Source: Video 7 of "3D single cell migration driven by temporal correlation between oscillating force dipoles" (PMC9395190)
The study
The authors place fibroblasts at low density on a cell-derived matrix, a soft, porous, fibronectin-containing meshwork made by a dense fibroblast culture that is then lysed away. Cells enter it on their own. The authors film single cells, track how the surrounding matrix is displaced, and ask how the two relate over time.

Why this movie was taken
It is one of the examples of how a single cell behaves inside this matrix. It is a single greyscale panel that looks like phase contrast, with no fluorescent marker visible. The caption names no drug. The cell is most likely an NIH3T3 mouse fibroblast, the main line used, but the caption does not say so. The printed clock is hh:mm and runs from 00:00 to 02:22; the frame interval is not stated. Scale bar 25 µm. The paper does not say whether stage drift was corrected in this file.

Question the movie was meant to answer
Over about two hours, what happens to the cell's position and shape, and to its two ends, within the matrix?

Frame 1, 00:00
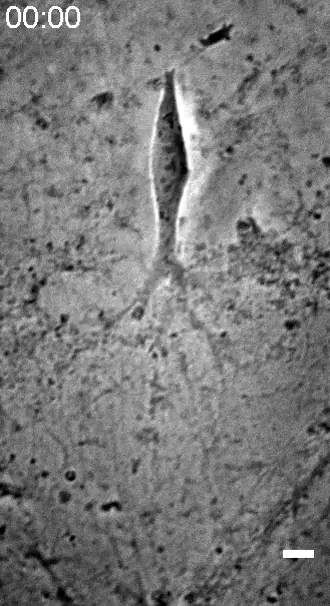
A single fibroblast, probably NIH3T3, sits in a soft fibronectin-containing meshwork left behind by other, now lysed, fibroblasts. In such matrices, fibroblasts generally extend actin- and microtubule-supported protrusions, grip fibres through integrin adhesions, and pull on them with actomyosin. Because the matrix is compliant, that pull can displace fibres as well as move the cell. Net movement therefore depends on which end holds and which lets go, and the experiment follows both ends over about two hours to see how protrusion, contraction and release are ordered.

At the start the cell is strongly elongated and already asymmetric. Its spindle-shaped body, roughly 160 µm long, has a bright phase halo, suggesting that it is thick rather than spread flat. One end tapers to a single narrow tip, as a retracting or anchored tail would. The other splits into at least two thin, low-contrast branches that diverge into the matrix, probably exploring and gripping separate fibres. Faint lines continue beyond the fork, roughly along the cell's axis; they could be matrix fibres drawn taut by the cell, or fibre alignment that was there before it arrived. The forked end is the likely front, but one frame cannot establish direction, traction or adhesion strength.

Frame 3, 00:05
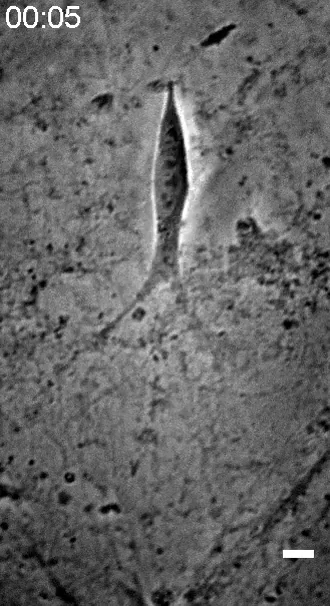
The fibroblast is moving toward its forked end, which supports that end as the front. In five minutes the rear tip and the thick body both advance roughly 10 µm relative to nearby matrix particles that stay put, so stage drift does not explain the shift. The body already edges forward in the first half, while most of the tail's advance comes in the second, when the tip narrows to a finer point. This suggests that actomyosin tension is pulling the body toward front adhesions and that rear grip is slipping or detaching in a short burst.

The front is also becoming less evenly split. One branch is now a distinct, continuous process reaching slightly farther into the matrix, while the other fades to a short stub. Probably the first has gained stable adhesions and the second is withdrawing, although a small focus change could hide so thin a branch. The faint lines ahead are also less distinct, so whether matrix tension has changed remains open.

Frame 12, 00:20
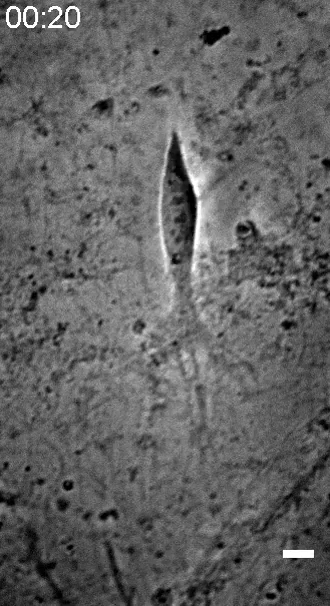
The fibroblast is now releasing grip at both ends while its body keeps advancing. The rear moves first and fastest: by 00:07 the thick tail has sprung forward about 20 µm, briefly trailing a thin strand to its old site. It then slows, ending roughly 35 µm ahead of where it started relative to the matrix and nearly still after 00:17. The contents advance more steadily, by about 26 µm, so the cell body shortens, as expected if stored actomyosin tension is freed when rear adhesions fail.

At the front, the oblique branch withdraws by 00:12, correcting my earlier guess that it was stabilising; the straighter branch becomes the leading process. Matrix marks beside the lost branch shift about 8 to 10 µm forward, away from the cell, quickest as the branch disappears. The wider matrix on that flank moves only 4 to 6 µm, and on the other flank little or even backward near the front. The local excess is probably recoil as the branch's pull is lost, while the difference between flanks shows the meshwork itself shearing, from a source this movie does not identify. Fine streaks now extend ahead of the surviving front, either thin protrusions or newly tensed fibres. The body also forms a pointed corner at an oblique line on its flank, possibly a lateral attachment.

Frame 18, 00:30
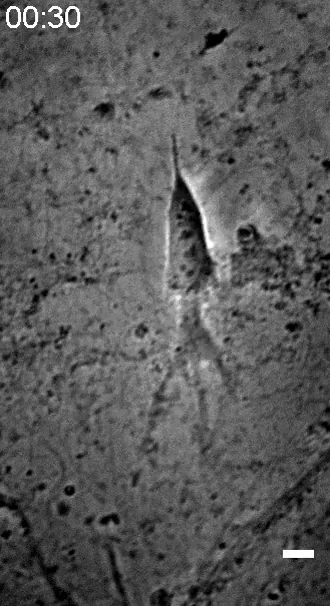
The fibroblast has switched from whole-tail recoil to hauling its body forward off a rear tip that still holds. The tip stays nearly fixed relative to the surrounding matrix, while the thick rear leaves it by about 30 µm, drawing out a thin tail that was only just visible at 00:22. A remaining rear adhesion probably anchors this tether, so rear release is uneven.

The body's leading edge advances only about 20 µm, so the body shortens into a wedge, wide and blunt at its front, with granules at that edge. Contraction from behind is probably pushing contents toward the narrow neck, where the cell or matrix resists passage. A brief side spike appears there at 00:27.

Ahead, the neck opens into a fan of processes. From 00:22 a new one appears on the same side as the withdrawn branch and reaches roughly 70 µm beyond the fan by 00:27, along a row of matrix marks that makes its exact end uncertain. A shorter process lengthens on the opposite side, and thin streaks run between them, so the front explores both sides again and no single process leads. The flank corner slides forward past the oblique line, weakening my lateral-attachment reading.

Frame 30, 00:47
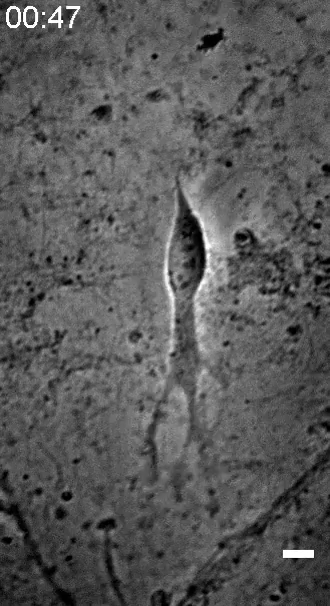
The fibroblast is now pulling in its tail while its thick body stalls, so the rear catches up. After allowing for about 3 µm of common image drift, the rear tip advances roughly 30 µm. It slips slowly at first, then takes its quickest step between 00:42 and 00:45 and pauses, as expected if the last rear adhesions slide under actomyosin tension and then partly fail. The remaining tether is short.

The body's leading edge makes almost no headway, but its shape relaxes. The pointed flank corner smooths by 00:37, and the blunt granular shoulder rounds off by 00:45, leaving a compact spindle running smoothly into the neck. The neck has become a thicker, longer column, so cytoplasm is probably moving forward while a bulkier part, perhaps the nucleus, lags.

At the front, the most oblique side process fades by 00:42. Two processes, more nearly aligned with the cell, become better defined beyond a fork that has moved forward. Pull is probably now concentrated along them, though neither clearly leads.

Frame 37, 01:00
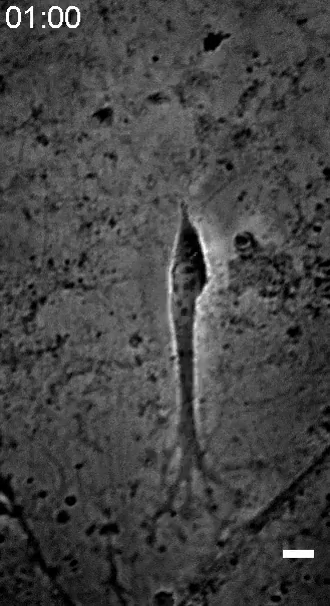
The fibroblast is advancing at both ends while its thick middle moves into the neck. After allowing for a few micrometres of image drift, the rear tip gains roughly 15 µm, mostly before 00:52, then creeps, so the remaining tail grip probably still slips and holds by turns.

At the front, the fork moves about 45 µm forward, much farther than the process tips. The branches converge as the gap between them shrinks, lengthening and narrowing the single column behind. Cytoplasm is probably filling the fork while the branches are drawn together under tension; one branch sweeps inward, weakening my idea that pull had settled on two stable processes. By 01:00 the front has several short, diverging processes, probably renewed exploration.

By 01:00 granules have entered the neck and one flank tapers smoothly into it, while the other keeps an angular shoulder that hardly advances. Something bulky, perhaps the nucleus, or local matrix resistance may hold that side.

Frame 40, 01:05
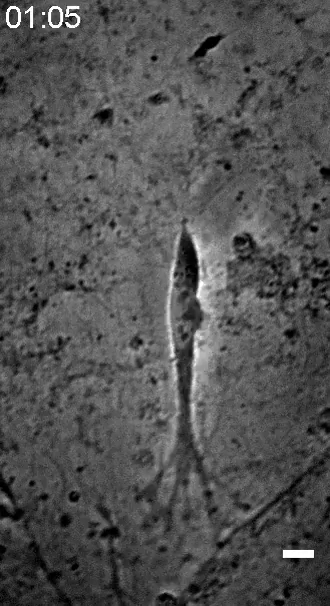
The fibroblast is now bringing its lagging shoulder forward, while its front spreads into a fan. Between 01:00 and 01:02 granules in the body already move ahead by about 7 µm, but the shoulder's leading edge stays put. By 01:05 that edge has advanced roughly 25 µm as a smooth, rounded bulge, and the body behind it is slimmer. This fits bulky contents, perhaps the nucleus, passing a tight spot under actomyosin pressure or front pull. A bleb or a local loss of matrix grip could look similar, and no nuclear marker distinguishes them.

The rear tip follows more evenly, by about 13 µm, so remaining tail grip is probably slipping rather than snapping.

The fork hardly advances. From it, at least four processes now diverge at wider angles, one ending in a broader patch, which supports renewed exploration over commitment to one path. Nearby matrix marks shift only a few micrometres without a consistent direction, so pull by these processes cannot be judged.

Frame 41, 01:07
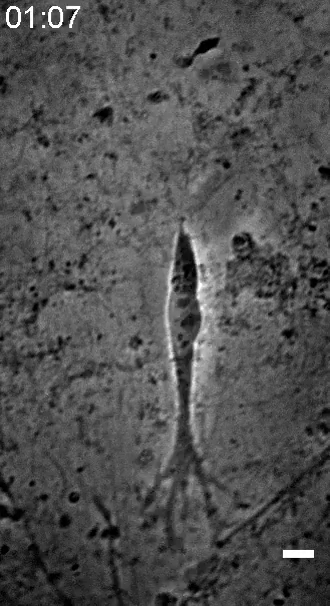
The fibroblast is absorbing the flank bulge into a smooth spindle while its rear tip holds again. The notch behind the bulge fills in, and the bulge's front slope moves forward by about 8 µm. Inside, dark patches and granules shift together by about 5 to 7 µm, so bulk contents are moving with the contour. This favours a bulky body settling past a tight spot and weakens the idea of a bleb. The paler zone with dark patches at the widest part could be the nucleus with its nucleoli, but no marker confirms it.

The rear tip makes no measurable advance relative to nearby matrix particles, while the thick body pulls away and draws out a thin tail of about 10 µm. Remaining adhesions have probably regripped, after the even slip of the previous interval.

At the front, the fork barely advances. The processes still diverge, and the broad patch on one narrows. Exploration therefore continues without a clear leader, while contents move forward behind it.

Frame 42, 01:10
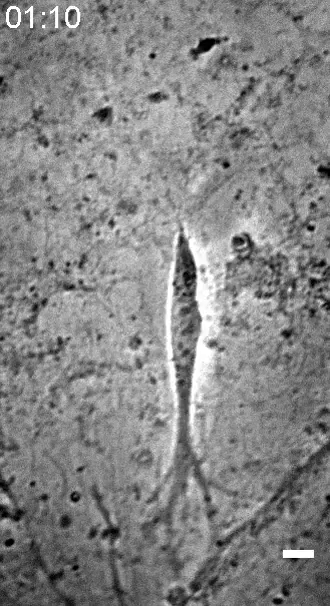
The fibroblast keeps moving its contents forward while its flank stays where it was. Dark patches and granules in the thick body advance together by about 6 to 7 µm relative to steady matrix particles, and more granules now sit in the neck. The widest point of the bulge does not advance and becomes a blunt corner, although its front slope flattens into a longer taper. Contents and contour therefore no longer move together as they did at 01:07. The corner is probably held by local adhesion or matrix contact while cytoplasm slides past, driven by rear contraction or front pull.

The rear tip gains about 5 µm or less and leaves a faint strand, so its hold probably continues with slight slipping.

At the front, the fork barely moves and the processes still diverge. The outermost looks fainter, but focus and brightness have changed, so withdrawal is uncertain. The same change blurs the possible nucleus.

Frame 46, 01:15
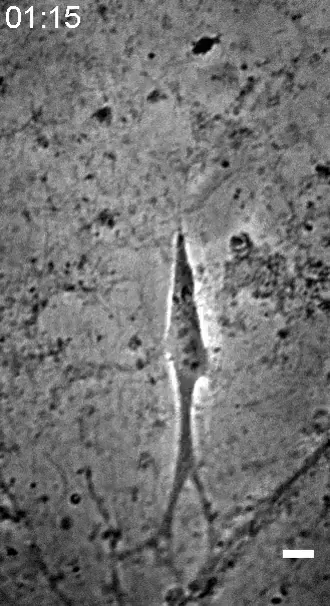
The fibroblast frees the held corner on its flank, and its thick body crowds forward into the neck. The flank ahead of the corner has widened by 01:12, and by 01:15 the body's widest part lies roughly 35 to 40 µm farther on, ending in an abrupt shoulder. Internal patches advance only about 10 to 15 µm, so this is mainly local swelling and reshaping. The pale patch-filled zone, possibly the nucleus, sits just behind the step and is probably pressing on the narrow neck, which is now nearly clear of granules. The opposite flank also forms a corner, near a matrix line that may resist it.

The rear tip gains about 5 µm, so tail slippage cannot account for most of the reshaping.

At the front, the fork advances about 15 to 20 µm, mostly by 01:12. The outer processes fade, leaving two main branches. One gathers from a broad splay into a thicker process, and by 01:15 a faint line links its end to a dark strand beside it, suggesting a new contact. That strand has itself lengthened by about 15 µm since 01:10, so it is probably another cell's process rather than a matrix fibre, although focus and brightness have also changed.

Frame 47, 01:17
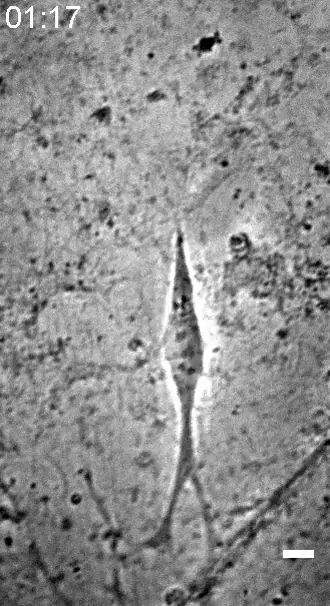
The fibroblast is relaxing the step at the front of its body as contents feed into the neck. The abrupt shoulder on one flank has flattened into a longer taper with only a slight step left, and a patch now lies farther into the neck entrance. Relative to steady matrix particles, internal patches advance only about 4 to 6 µm, so the contour again changes more than the contents move. Probably actomyosin tension is easing the bulky region, perhaps the nucleus, into the constriction. The opposite corner stays beside its matrix line, consistent with local contact or adhesion holding it.

The rear tip does not measurably advance while the tail behind the body slims, so its remaining grip probably holds and contents are drawn off it.

At the front, the fork barely moves. The thicker branch now ends in a small triangular foot, suggesting local spreading or adhesion. Its faint link to the dark strand beside it is less distinct, which weakens my new-contact reading, although focus has changed.

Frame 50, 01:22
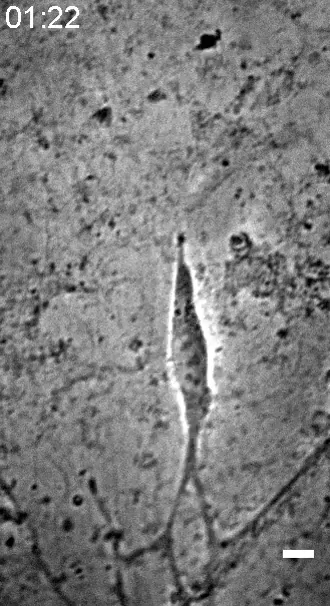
The fibroblast keeps squeezing its bulky contents into the neck against a rear tip that still holds. Relative to steady matrix particles, the internal patches advance about 10 µm, moving faster after 01:20, while the tip and its small dark knob barely move. The thick body therefore draws a thin tether out behind it, as expected if remaining tail adhesions resist actomyosin tension.

At the neck, the taper seen at 01:17 refills. By 01:22 granular cytoplasm forms a new shoulder roughly 20 µm farther along the same flank. The relaxation was thus brief, and swelling has resumed ahead of the possible nucleus. The opposite corner softens and slides past its matrix line, so any hold there is weak.

The fork barely advances, but both branches now appear continuous with dark lines, one leading to a thick fibre and the other to the strand that is probably another cell's process. A further process runs beyond the former foot. This revives the new-contact reading, so traction may act on both sides, through matrix on one and possibly through a neighbour on the other. Sharper focus there could have revealed existing links, so new growth or pulling remains unproven.

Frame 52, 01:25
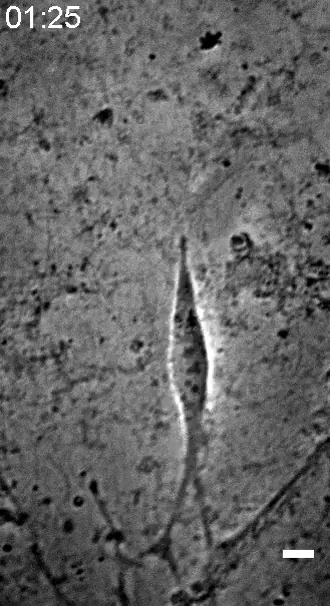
The fibroblast keeps feeding its contents toward the neck while the tail holds. Relative to steady matrix particles, the internal patches and rear granules advance together by about 4 to 5 µm. The rear tip does not measurably move, so the tail behind the body slims and lengthens, as expected if its adhesions resist actomyosin tension.

The granular shoulder at the neck smooths out, and the neck ahead looks slightly fuller and greyer, so that cytoplasm has probably flowed into it. Together with the earlier step and taper, this suggests repeated filling and easing at the constriction, with the patch-filled zone, possibly the nucleus, following behind.

At the front, the branch with the foot now continues the neck in one smooth curve. Its triangular foot is broader, about 5 µm farther on, and still sends out a process, favouring local spreading or adhesion. The other branch fades near its end, and both links, to the thick fibre and to the dark strand, are less distinct; softer focus could explain this. Neither the fibre nor the strand moves much, so the two-sided traction I proposed remains unproven.

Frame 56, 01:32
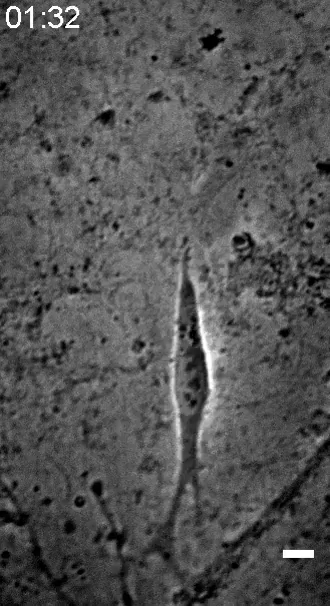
The fibroblast is bringing its probable nucleus up to the neck entrance. Relative to steady matrix particles, granules and patches advance together by about 10 µm, mostly before 01:30, then slow. From 01:30 the patch-filled pale zone shows a smooth, rounded leading edge, with patches resembling nucleoli. This strengthens the nucleus reading without proving it, and the slowing fits resistance at the constriction.

A corner forms on one flank by 01:27 and stays put as contents pass. A faint matrix line meets it, suggesting local contact or adhesion. Ahead, the neck thickens and gains a halo on both sides, so cytoplasm is probably entering before the nucleus. The rear tip slips only a few micrometres at most, which points to pull or pressure inside the cell more than tail release.

The fork stays still. The footed branch looks thicker at 01:30, then slims; the other appears much shorter by 01:32, probably withdrawing, though focus varies. Its fibre link is no longer visible and nearby fibres barely shift, further weakening two-sided traction.

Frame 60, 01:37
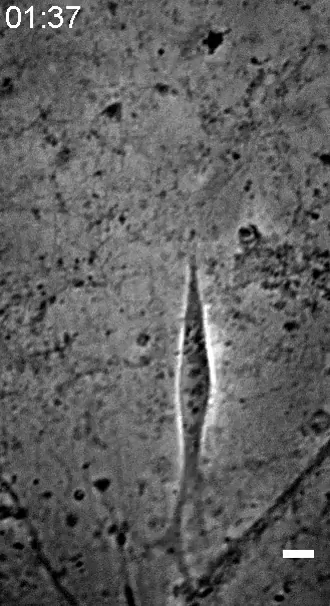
The fibroblast has shortened its tail again while its contents push into the neck, so both ends of the thick body now move. After allowing for about 5 µm of image drift, the visible rear end advances roughly 14 µm, nearly all by 01:35, and then holds. This fits a brief slip or detachment of tail adhesions under actomyosin tension, although a very thin strand could persist out of focus. The small dark knob stays with the matrix, so it is probably a particle or a left-behind remnant, and my earlier use of it to mark the tip was unsafe.

Granules and patches advance about 10 to 15 µm and keep moving after the tail stops. The rear body slims, the flanks smooth, and granules enter the neck. The probable nucleus loses its distinct outline, so its passage through the constriction cannot be confirmed.

At the front, the footed branch remains the clearest process, with an extension reaching toward the thick fibre. The other is barely visible, consistent with withdrawal, though focus there has softened and traction remains unproven.

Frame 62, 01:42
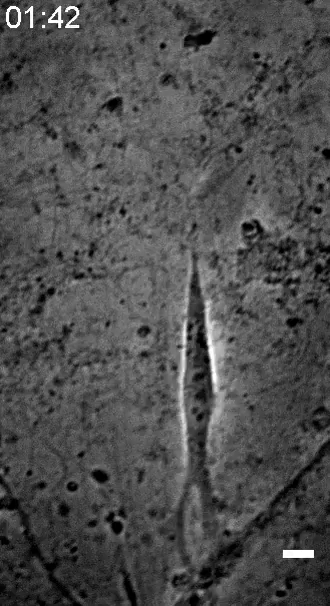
The fibroblast keeps driving its contents into the neck while its rear largely holds. Allowing for roughly 5 µm of image drift, the nucleolus-like patches advance about 10 to 12 µm at a fairly even pace, whereas the rear tip gains only a few micrometres. This again points to internal pressure or front pull more than tail release. A granule now lies well inside the darker, fuller neck. One flank sharpens into a corner at the body's widest part as contents slide past, perhaps through local matrix resistance.

At the front, both branches are distinct by 01:42, enclosing a pale gap and reaching toward the thick fibre. The second branch has therefore either regrown or returned to focus, so my earlier withdrawal reading is unsafe. The first branch's sideways foot fades by 01:40, probably retracting. Some matrix marks on that side shift about 5 µm away from the cell, a possible recoil, but neighbouring marks shift less, so lost traction remains a guess.

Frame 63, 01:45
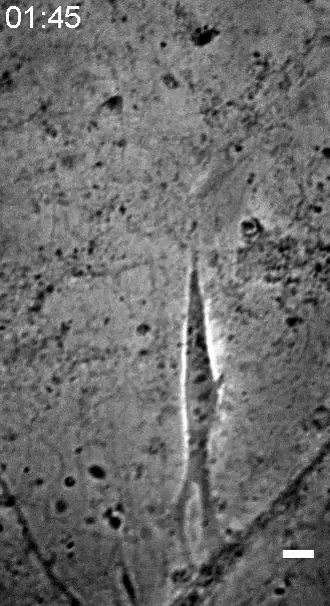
The fibroblast has almost paused, with its contents slowing and both ends holding. Its nucleolus-like patches gain only about 2 to 4 µm relative to nearby matrix marks, less than in the previous interval, while the tail tip stays in place and thins to a faint strand. The remaining tail grip probably still resists actomyosin tension. The fork does not advance, and the neck looks only slightly better defined, so the constriction may again be limiting flow.

The held flank changes locally: a short, sharp spur crosses the edge near the earlier corner, and the bright margin now breaks there. This is probably a small lateral protrusion or a matrix contact. The opposite flank has straightened.

At the front, both branches remain and look slightly thicker, so the second branch's persistence supports real presence over a focus artefact. Marks beside one branch shift about 2 µm rearward beyond distant ones, consistent with traction pulling matrix toward the cell, but also outward, so recoil or focus change cannot be excluded.

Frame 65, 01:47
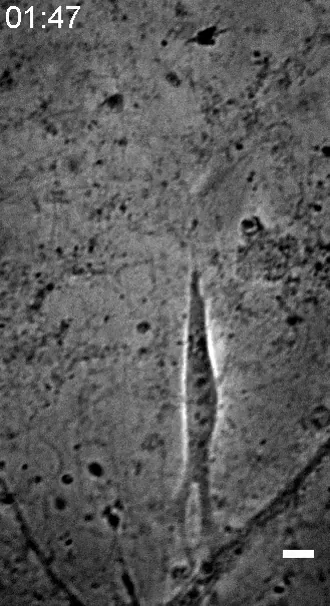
The fibroblast has ended its brief pause: its contents move forward again while the tail thins without clearly letting go. After allowing for about 2 µm of image drift, the dark part of the rear draws in by roughly 5 to 7 µm, but a faint thread still reaches its old site. This fits cytoplasm being drawn forward out of a tail that remains attached, although a change of focus could look similar.

The nucleolus-like patches advance about 4 to 6 µm, while dark material nearer the neck moves less. Contents are therefore probably crowding at the constriction, with the possible nucleus pressing up behind. The flank spur is gone and the edge there has become a smooth bulge, so the spur was a short-lived protrusion or contact rather than a lasting hold.

Both front branches persist and the fork gains only 2 to 3 µm. Nearby matrix marks shift mainly with the common drift, so the local rearward pull suggested at 01:45 gains no support.

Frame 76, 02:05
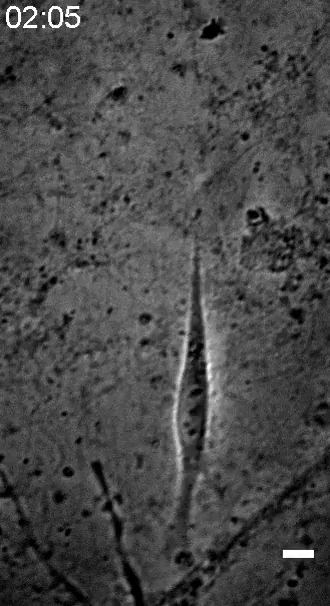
The fibroblast is giving up one of its two front branches and steering its body into the other, while the tail holds. Up to 01:52 both branches run side by side. By 01:57 one swings outward and thins, then shortens, leaving only a faint trace by 02:05. The other stays thick, and the body bends a few micrometres toward it. Probably the losing branch's adhesions slipped and its cytoplasm was drawn into the survivor, although softer focus on nearby fibres may hide a thin remnant and prevents judging recoil.

After allowing for about 6 µm of image drift, the nucleolus-like patches advance roughly 14 µm, slowly until 01:57 and faster afterwards, while the fork stays put. The possible nucleus therefore closes on the neck, perhaps because the front pull is no longer divided. The held flank briefly turns ragged at 01:52, then smooths.

The rear does not advance: the tail is dark again along the thread seen at 01:47, out to the same site in the matrix, so its anchorage has lasted throughout.

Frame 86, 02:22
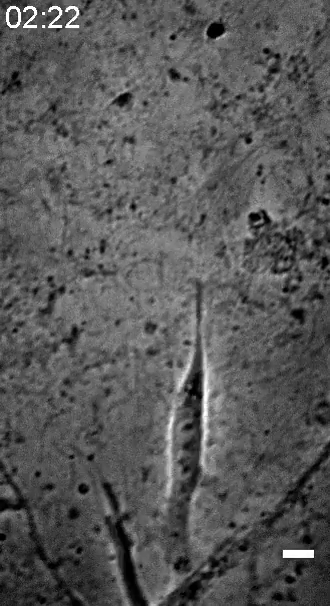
The fibroblast has shortened by roughly 25 to 30 µm, because its rear lets go while its front stays beside the thick fibre. Allowing for drift, the tail tip advances by about that distance, more than half by 02:10, then creeps. This fits partial failure of rear adhesions under actomyosin tension, with a slim tether still left.

The contents follow later. The nucleolus-like patches move about 25 µm, mostly after 02:12, and granules collect in a dark clump behind them. The possible nucleus now fills the neck entrance, and the neck ahead is broader. Rear contraction is probably pushing it, although front pull could contribute. One flank breaks into a ragged notch at 02:10 to 02:12, then smooths, perhaps a lateral contact being released.

The dark strand on that side thickens and gains a halo, and from 02:15 a swelling advances along it, so a neighbouring cell is probably moving its own body up a process. Over the same minutes the matrix on that flank moves about 4 to 10 µm farther forward than on the other, most near the front, and several micrometres sideways toward the fibroblast. The meshwork is therefore deforming, but the neighbour may be pulling it as much as this cell.

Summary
The fibroblast migrates as a front–rear polarised spindle. Forked processes explore the soft matrix, the thick body follows through a narrow neck, and a tapered tail holds, then slips. Integrin grip and actomyosin tension are the probable machinery, though neither is labelled.

By 00:20 the rear had recoiled about 35 µm relative to the matrix and an oblique front branch had withdrawn; by 00:27 a new process had extended on the same side. From 00:22 to 00:30 the body pulled away from a held tip; by 00:47 the tail had caught up while the body stalled. By 01:00 the fork had moved well forward, lengthening the neck. Between 01:05 and 01:37 the contents advanced in steps, with bulges and corners forming and easing as a bulky region, probably the nucleus, approached the neck. After a near-pause at 01:45, one front branch was lost by 02:05. The tail then shortened, mostly by 02:10, and the contents followed, leaving the cell 25 to 30 µm shorter beside a thick fibre at 02:22.

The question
The cell moves persistently toward its forked end and stays elongated. Allowing for drift, the rear tip gains roughly 170 µm and the thick body about 200 µm (00:00 versus 02:22), without visible reversal. The rear advances in uneven steps (00:05–00:20, 00:30–01:05, 01:32–01:35, 02:05–02:10) between holds. The front repeatedly forks, loses branches and reforms (00:12, 00:27, 01:00, 02:05), while the body narrows, bulges and smooths between the two ends.

The movie answers position, shape and rear behaviour clearly, but the front only partly: its thin processes fade with focus. The matrix does deform. By 01:32 one flank had been carried 15 to 25 µm forward, the other about 10 µm or less and almost nothing near the front. Between 01:32 and 02:00 the field shifted back, the front of the first flank farther than the other; after 02:05 the first flank moved forward again. This shear extends far to the side of the cell, so it does not establish this cell's traction, its adhesion or what drives each step.

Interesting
1. The contents crowd and ease repeatedly at the neck (01:05–01:32, 02:22). A stiff nucleus may limit progress, with rear contraction or front pull moving it. In fibrosarcoma cells squeezing through pores, deformation and recoil of the nucleus make speed uneven, and lamin A/C loss damps this (PMC6627020). Confidence is moderate for the crowding, low for the cause. Label nucleus and myosin II, then soften the nucleus by lamin A/C depletion or cut the tail with a laser.

2. The cell travels nearly straight along faint lines already ahead of it at 00:00. They could be aligned fibres guiding it, or fibres it had tensed. Confidence is moderate for the match, low for guidance. Image labelled fibronectin before cells enter, and compare paths on aligned and disordered matrix.

3. A dark strand near the front is probably a neighbouring cell's process. It lengthens by about 50 µm from 01:02 to 01:12, a front branch appears to touch it at 01:15 and 01:22, and by 02:22 it is thick and haloed after a swelling moved along it. The one-sided matrix shear could come partly from that neighbour. Confidence is moderate for the neighbour, low for the contact and for its pull. Use a wider field with membrane-labelled cells and ablate the structure while tracking matrix recoil.

